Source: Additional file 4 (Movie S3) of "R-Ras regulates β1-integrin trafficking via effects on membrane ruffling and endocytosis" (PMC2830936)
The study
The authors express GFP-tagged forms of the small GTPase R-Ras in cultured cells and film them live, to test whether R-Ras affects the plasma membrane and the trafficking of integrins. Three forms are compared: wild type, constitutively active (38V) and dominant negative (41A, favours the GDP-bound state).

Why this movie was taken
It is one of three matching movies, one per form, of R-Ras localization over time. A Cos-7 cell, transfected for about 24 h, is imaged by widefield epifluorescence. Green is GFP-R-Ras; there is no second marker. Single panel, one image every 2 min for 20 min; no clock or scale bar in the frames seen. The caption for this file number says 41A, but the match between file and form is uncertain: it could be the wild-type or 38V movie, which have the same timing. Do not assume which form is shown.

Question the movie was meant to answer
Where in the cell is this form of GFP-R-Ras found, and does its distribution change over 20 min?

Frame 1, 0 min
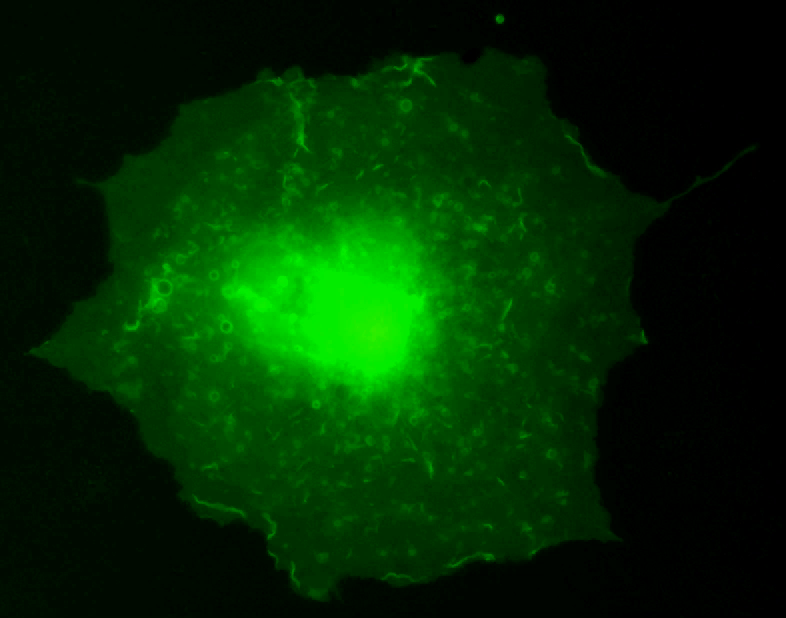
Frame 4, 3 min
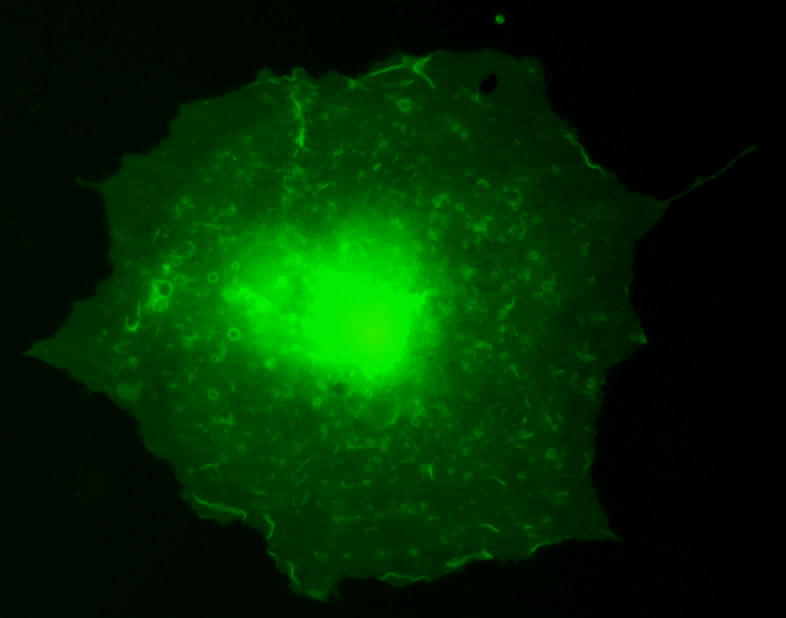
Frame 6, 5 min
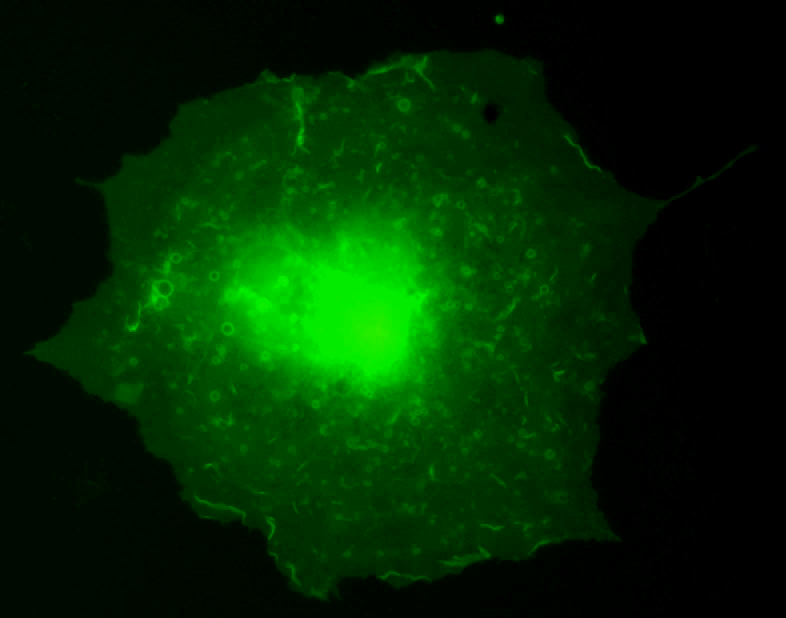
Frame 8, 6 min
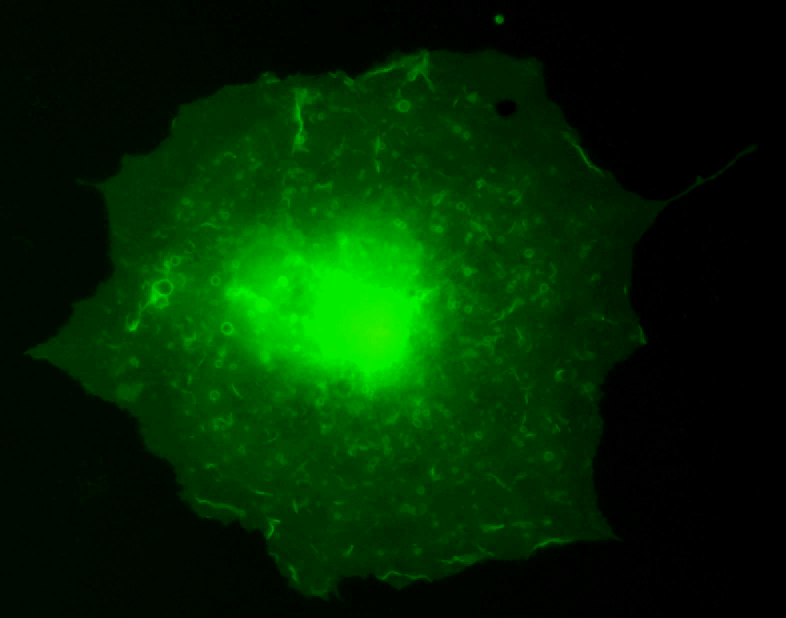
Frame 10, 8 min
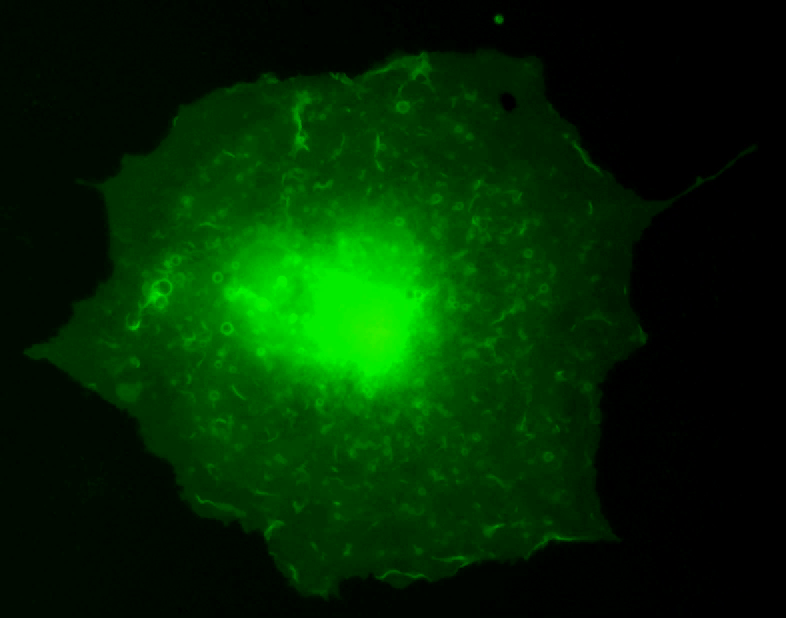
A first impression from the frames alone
A dark oval body enters from the cell edge, travels inward, veers and stops. Seen: a dark oval indents the upper margin at 0 min and is enclosed by labelled lamella at the next frame. It moves about three of its own lengths inward over two 2 min steps, veers sideways, and stays at one spot from about 8 min. The edge hardly moves and the oval keeps its size. Established: objects coupled to lamellipodial actin are carried rearward, and retrograde flow slows in the lamella. Inference: an incidental particle may have reported the cell's flow map, with a fast edge zone and a near-stationary zone only a few micrometres behind it. Arrest could also mean loss of coupling or capture by an adhesion. Nothing in the background predicts it.

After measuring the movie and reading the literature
Dark speck crosses cell edge, then lodges, turning
In one cell, a small black oval, probably a speck of debris, moved about 10 micrometres inward from the edge in four minutes, drifted sideways and partly back, then stayed in place while still turning; the movie cannot show whether the cell carried it.

What cannot be tested comes first. This is one oval in one cell, with no transmitted light, no actin marker and one image per 2 min. Neither what it is nor what moved it can be settled.

What is seen is solid. After removing repeated frames (11 real images), a black oval of about 20 by 14 pixels notches the upper margin at 0 min and then lies wholly over the lamella. Its steps are 34, 28.5, 16 and 6.3 pixels, then 1.6 to 3.4, while a fixed dot moves at most 0.62 pixel and the edge barely moves.

Two details go against the first reader's flow map. Between 4 and 8 min the oval returns 11 pixels toward the edge. And once stopped it keeps turning, by up to 84 degrees in one step, far above the roughly 9 degrees that threshold choice can give. It is held in place, but not rigidly.

I infer a light-blocking particle outside the cell. It is blacker at 0 min than the haze outside, keeps roughly its size and has no bright rim, unlike large R-Ras vesicles. Against this, the display floor is clipped, and the microscope stand, one of two, is not stated. Black gaps also occur in the S10 file, though they change size. "Enters" is too strong: crossing the silhouette is shown, uptake is not.

The first steps, 2.7 and 2.3 um/min at a scale inferred from Figure 2, match published beads carried rearward at 46.6 nm/s, and fast and slow flow zones are well described. So transport by the cell is possible. But simple slowing does not reverse a particle, firm coupling would limit turning, and labelled neighbours move only 0 to 2 pixels per step. R-Ras does not mark actin, so that is not decisive. A loose particle, weakly caught, fits as well.

No matching travelling oval was found in 5 of 5 other movies; the detector follows the known oval in 21 of 24 file frames but misses it at the edge. The source paper shows the oval, unmarked, in Figure 2B, which is this same cell labelled 38V. The movie is thus probably 38V, not 41A. The passages read do not mention it.

Verdict: a real but incidental speck. If the cell carried it, that is known rearward transport; if not, it is debris. One particle cannot report a flow map or an R-Ras effect.

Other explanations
(ii) Loose particle moved by medium currents or settling, then weakly caught, about 40%: for, reversal, sideways path, turning, still neighbours. Against: it stays nearly in focus, moves by micrometres per minute and then holds position to 1.2 px. At 2 min sampling a jump and a glide look alike; R-Ras is not an actin marker, so still neighbours do not exclude flow. (iii) Self-moving contaminant such as a microbe or yeast, about 8%: for, oval, turning, about 3 x 2 um. Against: such bodies are usually transparent, and the position becomes fixed. (iv) Hole in the lamella, phagosome or macropinosome, about 10%: for, dark gaps occur in the S10 file. Against: no bright rim, size constant, turning, moves 34 px in one step past still features. (v) Sensor dirt, drift or codec fault, under 2%: the frame is stable to about 1 px while the oval moves and turns.

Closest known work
Nearest: PMC5299216 (opened, passages): poly-lysine beads placed on the lamellipodium edge of Swiss 3T3 cells move rearward at 46.6 nm/s, same as RFP-actin. Same: surface object leaving the edge at 2-3 um/min. Differs: controlled beads, 160 samples, actin marker. PMC2535565 (opened, passages): fast lamellipodial and slow lamellar flow with an abrupt boundary at new adhesions. Same: the proposed two zones. Differs: flow measured directly. PMC5349612 (listing only): rotation tracking of rolling cells, related in method. Left as new: only the reversal and continued turning of one stray speck in an R-Ras cell, which has no biological claim attached.

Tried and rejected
Repeated frames removed, 11 real images. Drift rejected. Flow map from membrane texture: mostly still or ambiguous patches with some false matches, cannot map actin. Bright rim: none. Turning as threshold noise: rejected. First scan script gave no output and was replaced; a denser scan with tracking gave 2 tracks in the S10 file, inspected and judged size-changing gaps. Search for R-Ras with bead flow gave no R-Ras paper among its results.

